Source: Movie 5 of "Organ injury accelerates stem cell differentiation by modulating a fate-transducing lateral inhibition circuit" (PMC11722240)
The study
The authors image the midgut of living, awake adult Drosophila through a window cut in the dorsal cuticle, and follow Notch signalling in single cells of healthy guts and of guts injured by feeding bleomycin.

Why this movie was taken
It is a close-up of one tracked cell from a wide-field movie of a healthy gut (3-day-old female, fed sucrose without bleomycin). A Notch-responsive driver (NRE-GAL4) expresses TransTimer, which makes two proteins together: a fast-folding, destabilised GFP (matures in about 0.1 h, half-life about 2 h) reporting current Notch activity, and a slow-folding, long-lived RFP (matures in about 1.5 h, half-life about 20 h) reporting recent activity. Left panel: merge, GFP green and RFP magenta. Middle: GFP alone, inverted grey. Right: RFP alone, inverted grey. In the inverted panels darker means more signal. The white arrow in the first frame marks the cell to follow; other labelled cells are also in view. Each frame is a projection of a confocal z-stack, 7.5 min apart, for about 20.6 h. Scale bar 5 µm.

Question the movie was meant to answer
How do the GFP and RFP signals of the marked cell behave over time in an uninjured gut?

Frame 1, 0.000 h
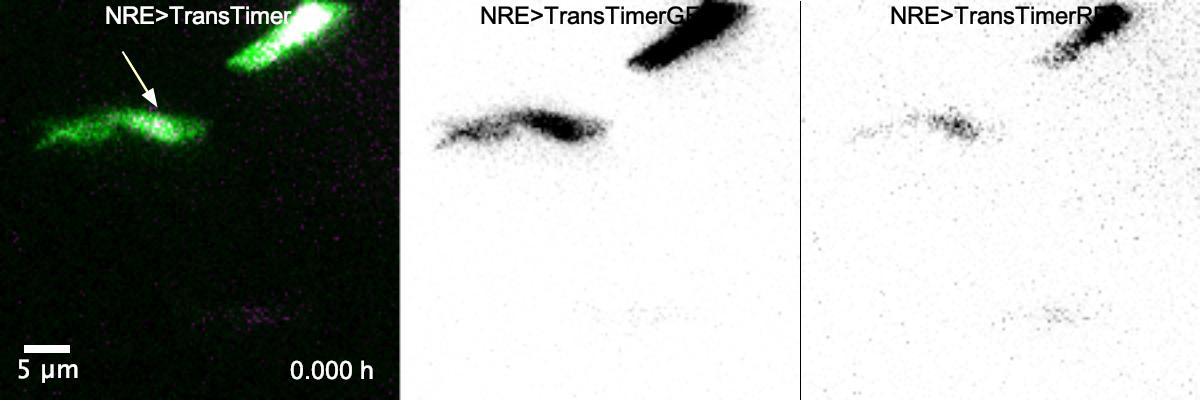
The adult fly midgut renews itself from basal stem cells. A stem cell presents Delta to its sibling, whose Notch receptor is cleaved; the freed intracellular domain joins Su(H) at target genes, and sustained signalling commits that cell as an enteroblast, which later matures into an absorptive enterocyte. Here the same complex drives NRE-GAL4 and so TransTimer: destabilised GFP follows current Notch activity with a lag that the GAL4 step lengthens, while slow-maturing, stable RFP keeps a record of it. The experiment asks whether signalling in an undamaged gut rises, holds or fades within one cell.

The marked cell has Notch on, or had it on within the last few hours, because GFP is strong, already at the display ceiling in parts of its core, while RFP is weaker and confined mostly to that core. That balance fits a recent start, though modest steady signalling could look similar, and one frame cannot separate them. The labelled body is nearly 20 µm long and has two GFP-dense zones with a paler stretch between them. It is therefore probably two thin cells end to end, the marked cell with nearly all the RFP and a dimmer partner, although a single elongated enteroblast with a swollen process cannot be excluded yet. A neighbour is strong in both reporters, so its signalling has probably lasted longer or been stronger. A third, distant cell keeps faint RFP with almost no GFP, suggesting that its Notch activity has largely ended.

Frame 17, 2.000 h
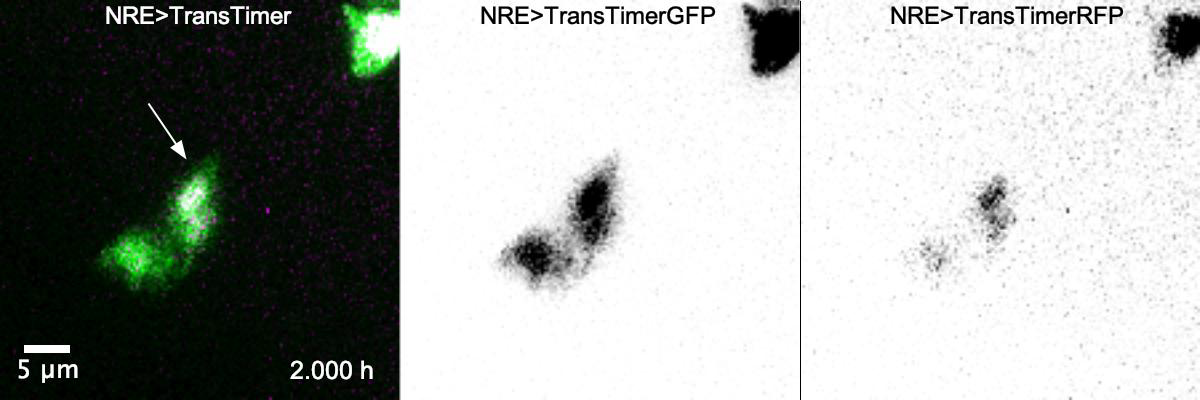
The marked cell keeps Notch targets on through these two hours. Its GFP core stays at or near the display ceiling across about one half-life, when without new synthesis it would have roughly halved, although slow loss of driver and mRNA could also prop it up, and the ceiling would hide a modest rise or fall. RFP reads up to about one and a half times denser in both cells or more, but mostly in the last half hour, as the cells change shape, so the record of signalling may be growing without that being shown.

The partner is now distinct: a dimmer body whose core lies about 6.5 µm from the marked cell's for most of this time, and which bends away at 2 h, with its own GFP and fainter RFP. They may be siblings, but no division is seen. The partner's darker GFP at 2 h could simply reflect its changed outline.

Both thin cells broaden from about 1.6 h, the strong neighbour also shortens and broadens, and the distant RFP-only cell rounds before leaving view at about 1.75 h. Such shared change suggests that the gut wall rolled, turning cells first seen in profile to face the viewer, rather than that each cell compacted by itself.

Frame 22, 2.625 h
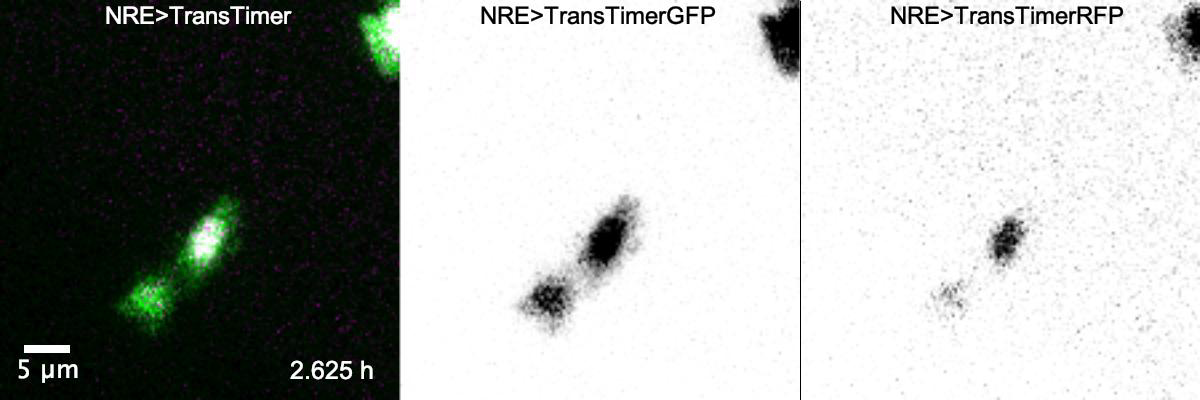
The marked cell still has Notch targets on, with no sign of switching off: its GFP stays strong for this half hour, too short for a 2 h half-life to reveal a modest fall in synthesis. Its RFP, split into two patches at 2 h, is a compact body one frame later and then varies from frame to frame. So abrupt a change fits tissue movement or refocusing better than new RFP, which needs about 1.5 h to mature.

The same step straightens the pair, so the partner's bend in my last note was transient and probably passive. Both now appear as distinct cells with dense reporter cores, probably nuclei, joined by a faint GFP-positive stretch that suggests continued contact. The core spacing grows from roughly 7 to 9 µm, but gut stretch could explain that as well as active separation.

The partner keeps moderate GFP with very faint RFP, so a difference in Notch history within the pair persists.

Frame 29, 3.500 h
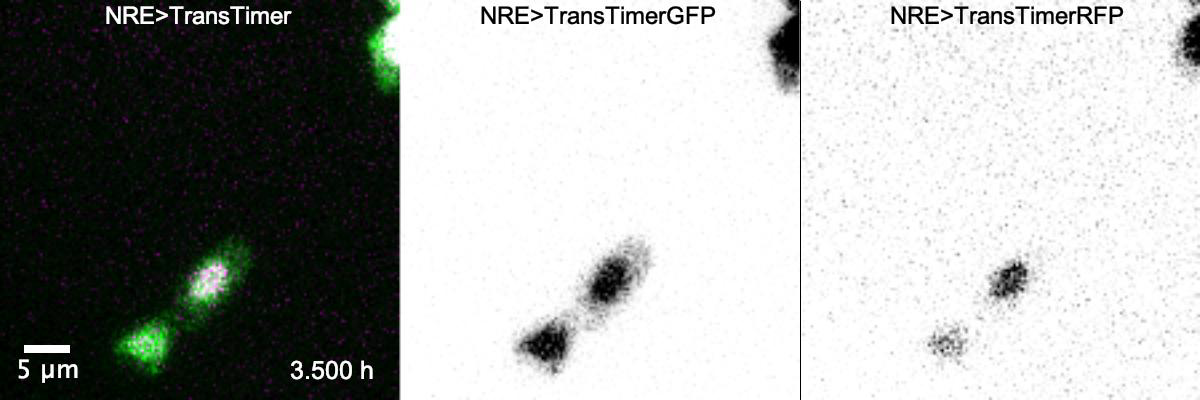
The two cells' current Notch readouts draw closer, with GFP in the marked cell paler around its core and the partner's GFP now about as strong or stronger. Both cells still have Notch targets on, or had them on very recently.

I would not read the marked cell's change as Notch switching off. Most of the dimming comes within one or two frames, partly recovers by 3.5 h, and RFP pales in several of the same frames, although a 20 h half-life allows only about 3% loss. A cell tilting or spreading within the moving gut wall fits better, though a modest GFP decline could be hidden beneath it. The partner's denser GFP comes as it compacts into a triangle, so new synthesis is possible but unproven; its RFP remains faint.

Core spacing swings between about 8 and 12 µm and ends near 10 µm, so steady active separation looks less likely. Faint GFP still bridges the narrow gap in several frames, consistent with continued contact.

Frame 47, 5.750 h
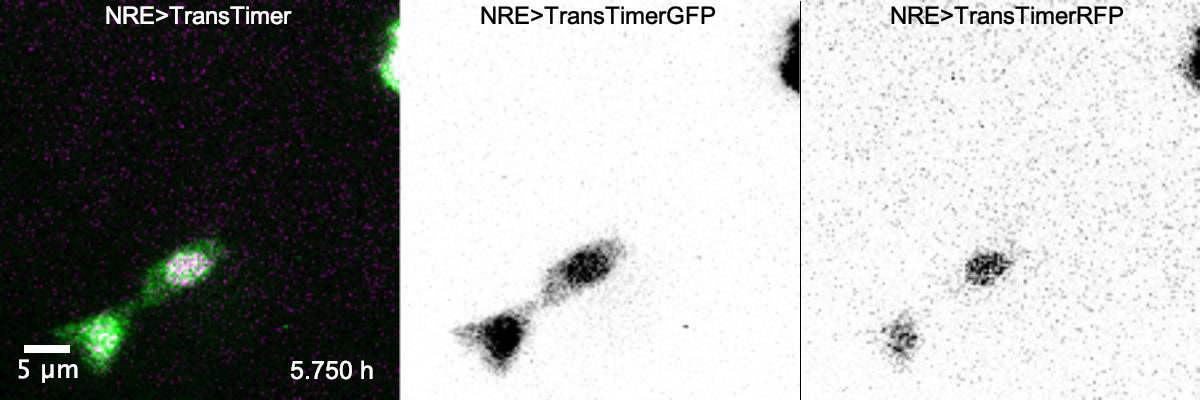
The pair now diverges: Notch output is probably rising in the partner, while the marked cell keeps signalling at a similar or slightly lower level. The partner's GFP core matches the marked cell's at about 4.1 h and exceeds it in most frames afterwards, reaching the display ceiling around 4.75–5 h. Because it began the movie dimmer and nearly three GFP half-lives have passed, it must be making new reporter. Its RFP from 4.1 h onward is about twice its level at 3–3.5 h, fluctuating but without falling back for long, as expected when earlier synthesis matures after about 1.5 h. Turning of the cell toward the viewer may still account for part of that gain.

The marked cell's GFP would be near 15% of its starting level without synthesis, yet it remains clear, so driver activity has continued. Its GFP and RFP both pale at 4.6 h and recover one frame later, which fits tissue movement better than Notch switching off.

The partner looks split at 3.9 h and both cells look doubled at 4.0 h, in RFP as well as GFP, but each is whole again by 4.1 h. Movement during the stack, not division, explains this. Tapering GFP-filled processes still link the cells, suggesting persistent contact.

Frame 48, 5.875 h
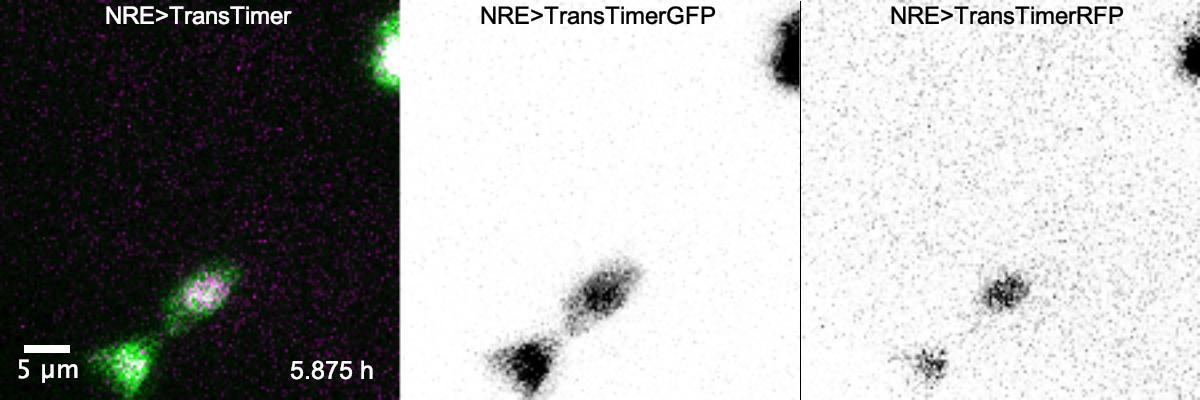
Notch output shows no convincing change in either cell over these 7.5 minutes; what changes is the tissue. The marked cell's GFP core is somewhat paler and more spread out, by about a tenth, but a 2 h half-life allows only about 4% loss even if synthesis stopped completely. Its RFP also looks slightly paler, although it should lose well under 1%, so a change in cell tilt or depth fits better than Notch switching off. The partner keeps dense GFP, and its RFP dips only within its usual frame-to-frame scatter, so the stronger record it acquired over the last two hours is not lost.

Both cells shift together by about 3.5 µm, keeping nearly the same orientation and a core spacing of about 11 µm. The strong neighbour moves differently, bringing more of its body into view, so the gut wall has probably sheared or turned locally, perhaps through visceral muscle contraction. The pair travels as a unit and faint GFP still reaches into the gap between them, consistent with continued contact, though shared tissue could carry them together without it.

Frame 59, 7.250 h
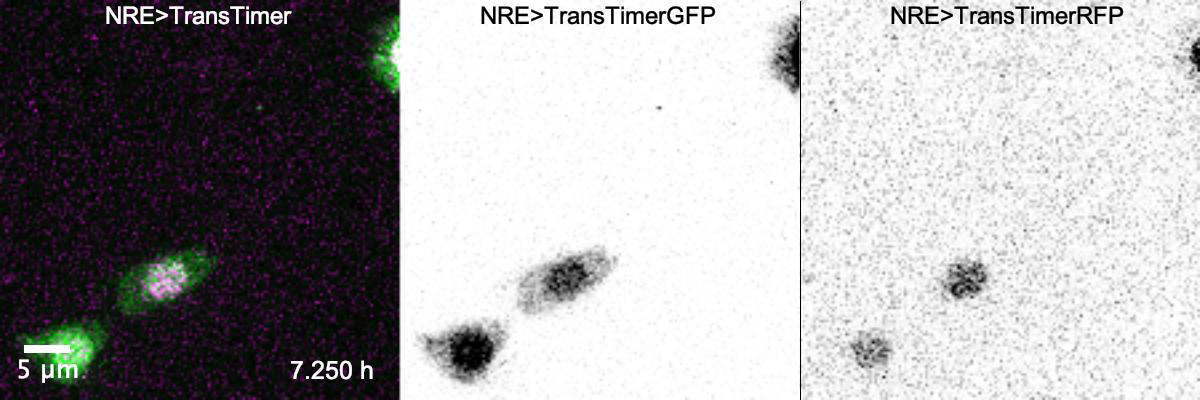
Both cells keep Notch targets on, with no convincing rise or fall in either. Without synthesis, the marked cell's GFP would drop to about 60% over this interval, yet its core stays dense and the surrounding cytoplasm remains clearly labelled. Both reporters pale in both cells at 6.4 h and recover one frame later, too fast for Notch or protein turnover; tissue movement or focus is more likely.

The partner still has the denser GFP, and its RFP forms a compact, probably nuclear patch in every frame except that brief dip, at a level kept since about 4.1 h. That strengthens the case that its earlier signalling is maturing into a record, although the patch is still paler than the marked cell's.

The cores move from about 11 to 13 µm apart by 6.5 h and stay there, beyond most of the earlier swings, so I now take separation more seriously. The GFP bridge thins and is hardly detectable at 7.25 h: the cells may be losing contact, or a fine process may be too dim to see. Tissue stretch could also contribute.

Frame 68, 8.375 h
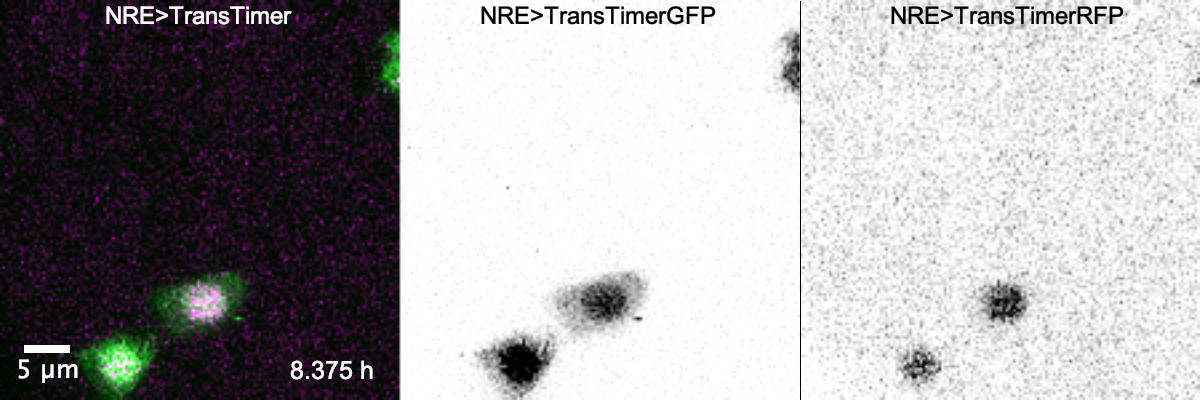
Notch output is steady in both cells over this 1.1 h. Without synthesis the marked cell's GFP would fall to about 68%, a drop its return near its earlier level at 8.375 h argues against, though one interval alone would not exclude a small decline. At 7.75 h its GFP and RFP pale together and are dense again one frame later, while the partner is unaffected. RFP turnover is far too slow for this, so that cell probably tilted or shifted in depth by itself.

The partner still has the denser GFP. It spreads into a diffuse GFP plume at 8 h, loses most of its GFP and RFP at 8.1 h, and is dense again by 8.25 h. Neither decay nor synthesis can act in minutes, so the cell probably moved during the stack and briefly left the imaged depth. Its compact RFP patch is otherwise present throughout, supporting a lasting record of earlier signalling that remains lighter than the marked cell's.

The cores vary between about 11.5 and 14 µm apart and end near 11.5 µm, as the marked cell becomes shorter and plumper. This weakens the case for steady separation that I raised earlier. No clear GFP bridge persists, so contact is unproven.

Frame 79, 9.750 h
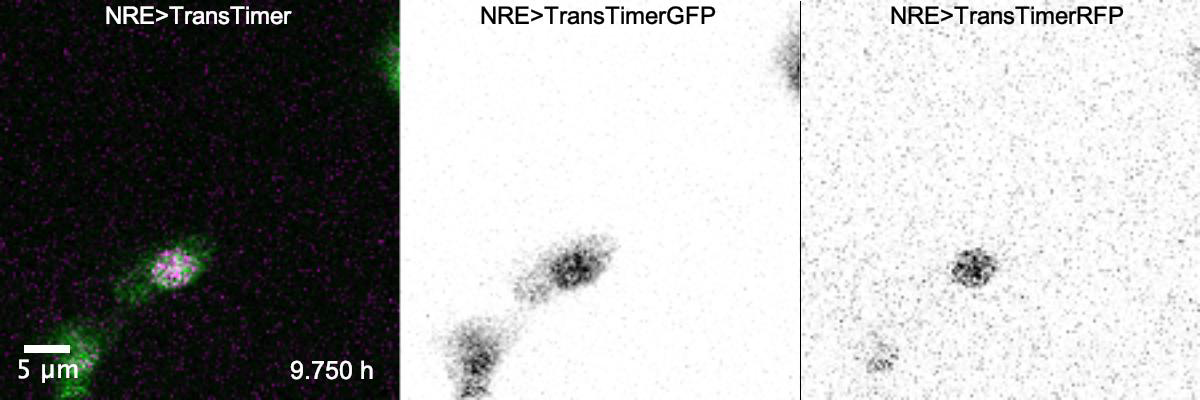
Notch targets remain on in the marked cell, with perhaps a mild decline in output. Without synthesis its GFP would fall to about 62% over this interval. The core is modestly paler in most frames from 9 h than before. It looks dense again at 9.25 h, but the cell is then stretched and its RFP also jumps for that one frame, so it was probably caught twice as it moved during the stack. That frame is no evidence that output recovered. RFP pales and darkens with GFP around 9–9.25 h, far too fast for its turnover, which again points to movement.

The partner keeps dense GFP until 9.5 h, then loses much of its GFP and RFP signal within 15 minutes. Decay alone would remove only about 8% of GFP and 1% of RFP, so Notch shut-off cannot explain this; the cell has probably shifted or tilted as it lengthens.

Core spacing returns to about 12–13 µm, then 13.5–14.5 µm from 9.5 h, so the close approach at 8.375 h was temporary. Facing GFP-filled tips nearly meet at 8.6 h and 9.5 h, so contact could persist as the cells are drawn apart.

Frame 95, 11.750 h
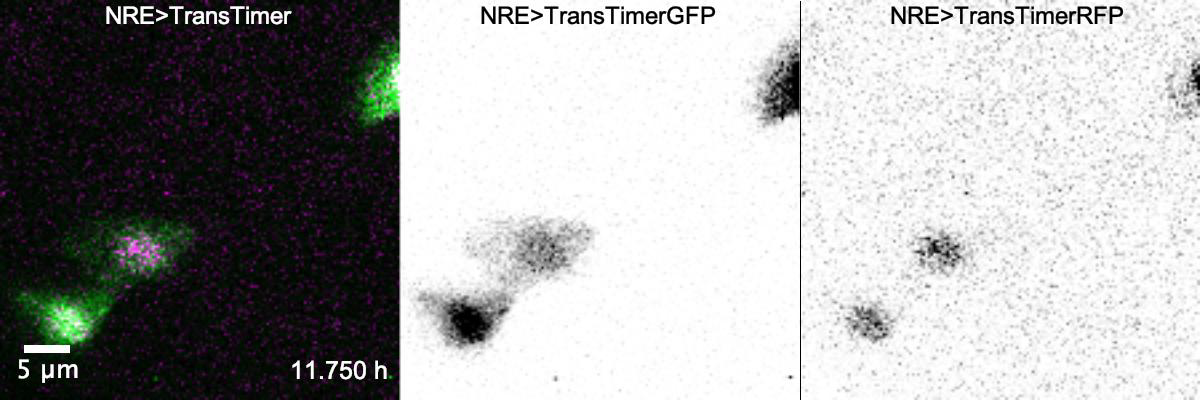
The marked cell spreads out while its Notch output holds or falls only slightly, and the partner's stays high. The marked cell's GFP core pales by about a quarter and is palest at 11.6–11.75 h, but its labelled outline grows by a similar fraction and its whole-cell GFP is nearly unchanged. Full shut-off would halve GFP over these 2 h, so synthesis must continue. Whole-cell RFP is also nearly level. Flattening or tilting of the cell, perhaps with some true growth, therefore explains the paler core better than a fall in signalling, although a small decline could be hidden.

The partner's GFP and RFP are both dense again one frame after 9.75 h, confirming that its earlier dip was positional. Its RFP patch now matches or slightly exceeds the marked cell's, while its GFP is much stronger: similar records, but different current activity, reversing the difference seen at the start.

The cores draw together from about 14.5 to 11 µm, mostly gradually after an early step, so separation is not sustained. The partner's GFP-filled process repeatedly reaches the marked cell's edge, consistent with contact, although touching membranes cannot be resolved.

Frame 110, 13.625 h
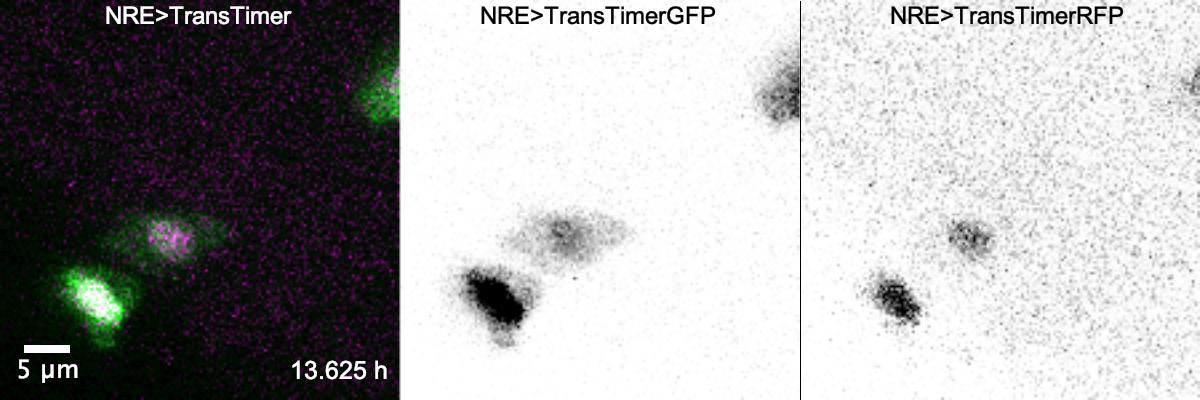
The pair's Notch readouts stay far apart: the partner remains strongly on, while the marked cell's signal starts to fall. The partner's GFP core is dense and larger by 12.75 h and again at 13.625 h, but it is at the display ceiling, so a rise in output cannot be shown. Its RFP patch is now darker than the marked cell's, as expected if hours of earlier synthesis are maturing into a record. Compaction or tilt could add to this, since its core changes from round to oval and stays so.

The marked cell's GFP would fall to about 52% without synthesis. Whole-cell GFP drops by roughly a quarter, more than its spreading explains, so weak output continues. RFP falls by nearly as much, however, when turnover should remove only about 6%, so part of this loss is probably depth or detection.

The marked cell broadens or stretches for single frames at 12 and 12.6 h, and the partner appears doubled at 12.5 h, in both reporters. Each is whole again one frame later, so they probably moved during the stack; there is no division.

The partner becomes less triangular and its process facing the marked cell thins, although a slender arm still shows at 13.5 h; from 13 h it also extends a short tip on another side. Contact is less evident, although core spacing is mostly 10–11 µm apart from those smeared frames.

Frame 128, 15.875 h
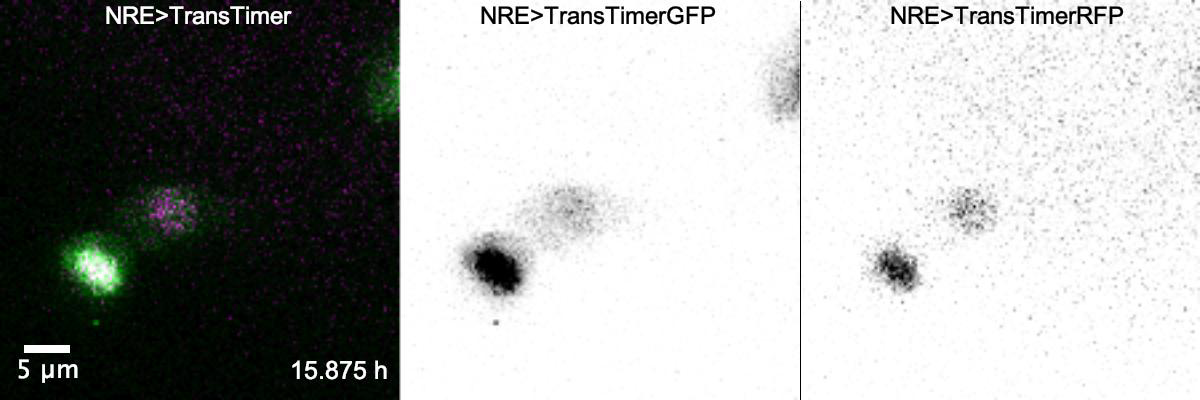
The marked cell's Notch output is probably falling, while its partner remains strongly on. The marked cell's GFP pales gradually and its core hardly stands out by 15.5–15.875 h. Complete shut-off would leave about 46%; core GFP ends a little above half, so a partial fall fits, with weak output continuing. Its RFP patch also becomes paler, by up to about 30%, when turnover should remove only about 8%. Even so, GFP now falls faster than RFP, which a change in depth alone explains less easily than declining synthesis. RFP background drops too, and the strong neighbour pales as it leaves view, so poorer detection probably exaggerates the decline.

The partner's GFP core stays dense over more than one half-life, which requires continued synthesis, although its display is too saturated to reveal a further rise. It dims in both reporters for one frame at 15.75 h and recovers at once, so that dip is positional. Its RFP patch otherwise remains the darker of the two, so its record persists.

The partner's short tip is broad at 14 h, thins, and is gone by 15.5 h, leaving a compact oval cell: a transient protrusion that probably retracted, or tilted from view. Core spacing holds near 10–11.5 µm, and faint GFP edges nearly meet again, so contact remains possible.

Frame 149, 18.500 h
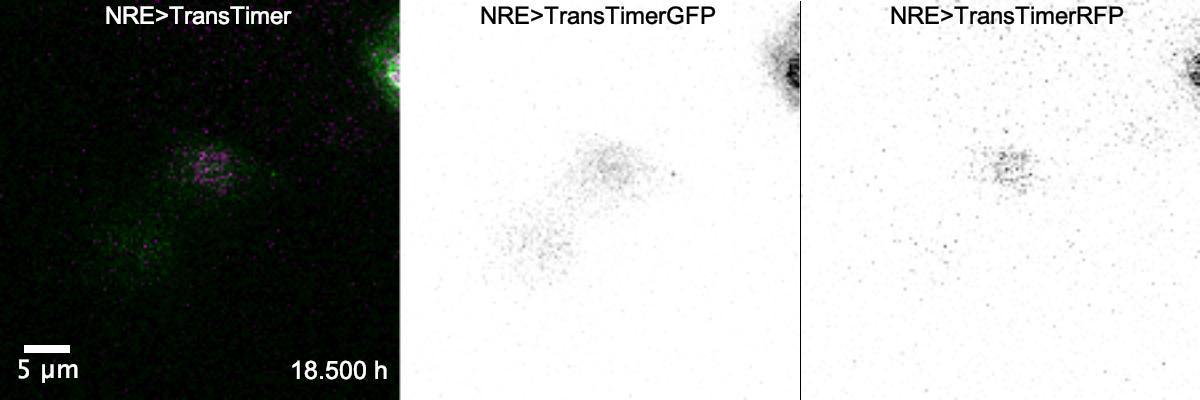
The partner abruptly loses signal, and this is not a readable Notch shut-off. Its dense GFP core becomes a pale, diffuse disc in one 7.5-minute step after 16 h, partly recovers at 16.5 h, and is almost lost by 17.25 h, as is its RFP. Decay could remove only about 4% of GFP in that first step. The marked cell and strong neighbour remain visible, so detection has not failed everywhere. The partner has probably moved or tilted out of the imaged depth, as this margin of the gut dims; reporter leaking from a damaged cell is possible, but no fragmentation is seen.

The marked cell is affected too. Its GFP falls to about half and then levels from 17.5 h, while its RFP loses about 40%, although turnover allows only about 9%. Shared loss of detection therefore accounts for much of this fading. GFP still declines somewhat more than RFP, so low or ending Notch output fits, but this interval cannot show how fast it fell. A compact RFP patch remains as a partly visible record.

Such depth sensitivity means that the partner's earlier apparent rise may have been partly positional. The cores stay about 10–12 µm apart, and a faint RFP-only cell comes into view near the strong neighbour from about 17.5 h.

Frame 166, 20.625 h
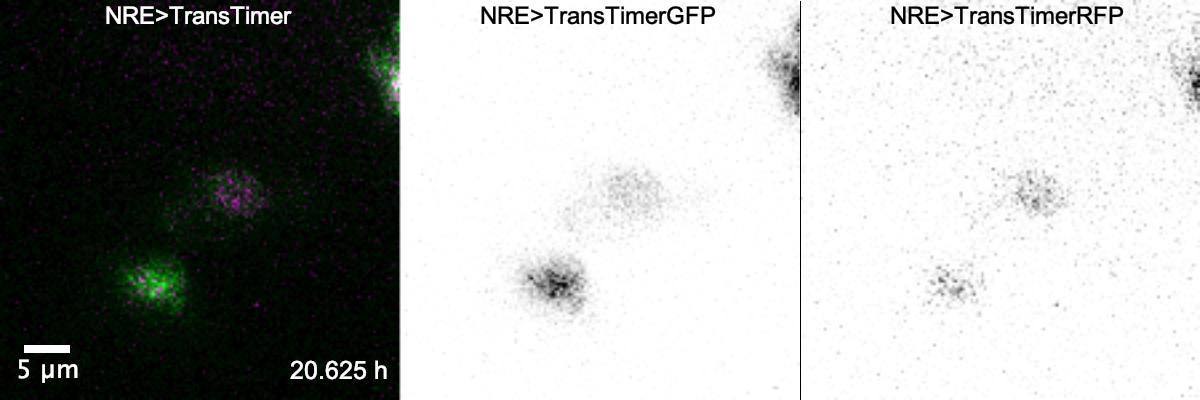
The partner's return shows that its earlier loss was mainly positional. Its GFP stays pale until about 19.5 h, then rises to a dense core by 20.25 h, and its RFP reappears over the same 45 minutes, about half its maturation time. Movement back into the imaged depth explains this better than a burst of Notch, and reporter leakage from a damaged cell, which I had left open, now looks unlikely. It does not regain its former strength in either reporter. Still, its whole-cell GFP, about 40% of the level before the fade, exceeds the roughly 22% that decay alone would leave after 4.4 h and may be under-read, so Notch output probably continued while it was poorly visible.

The marked cell stays at a low level: its core GFP is only slightly paler, although full shut-off would halve it over this interval, so weak residual output is likely. The same tissue movement could mask some fall. Its RFP is also level but only about a quarter of its mid-movie density. Across the movie both reporters end well below their plateaus and GFP falls further, fitting declining Notch output with a fading record, whereas the partner ends GFP-rich.

A faint GFP-filled process from the marked cell points toward the partner, but their cores end about 13 µm apart and contact is unproven.

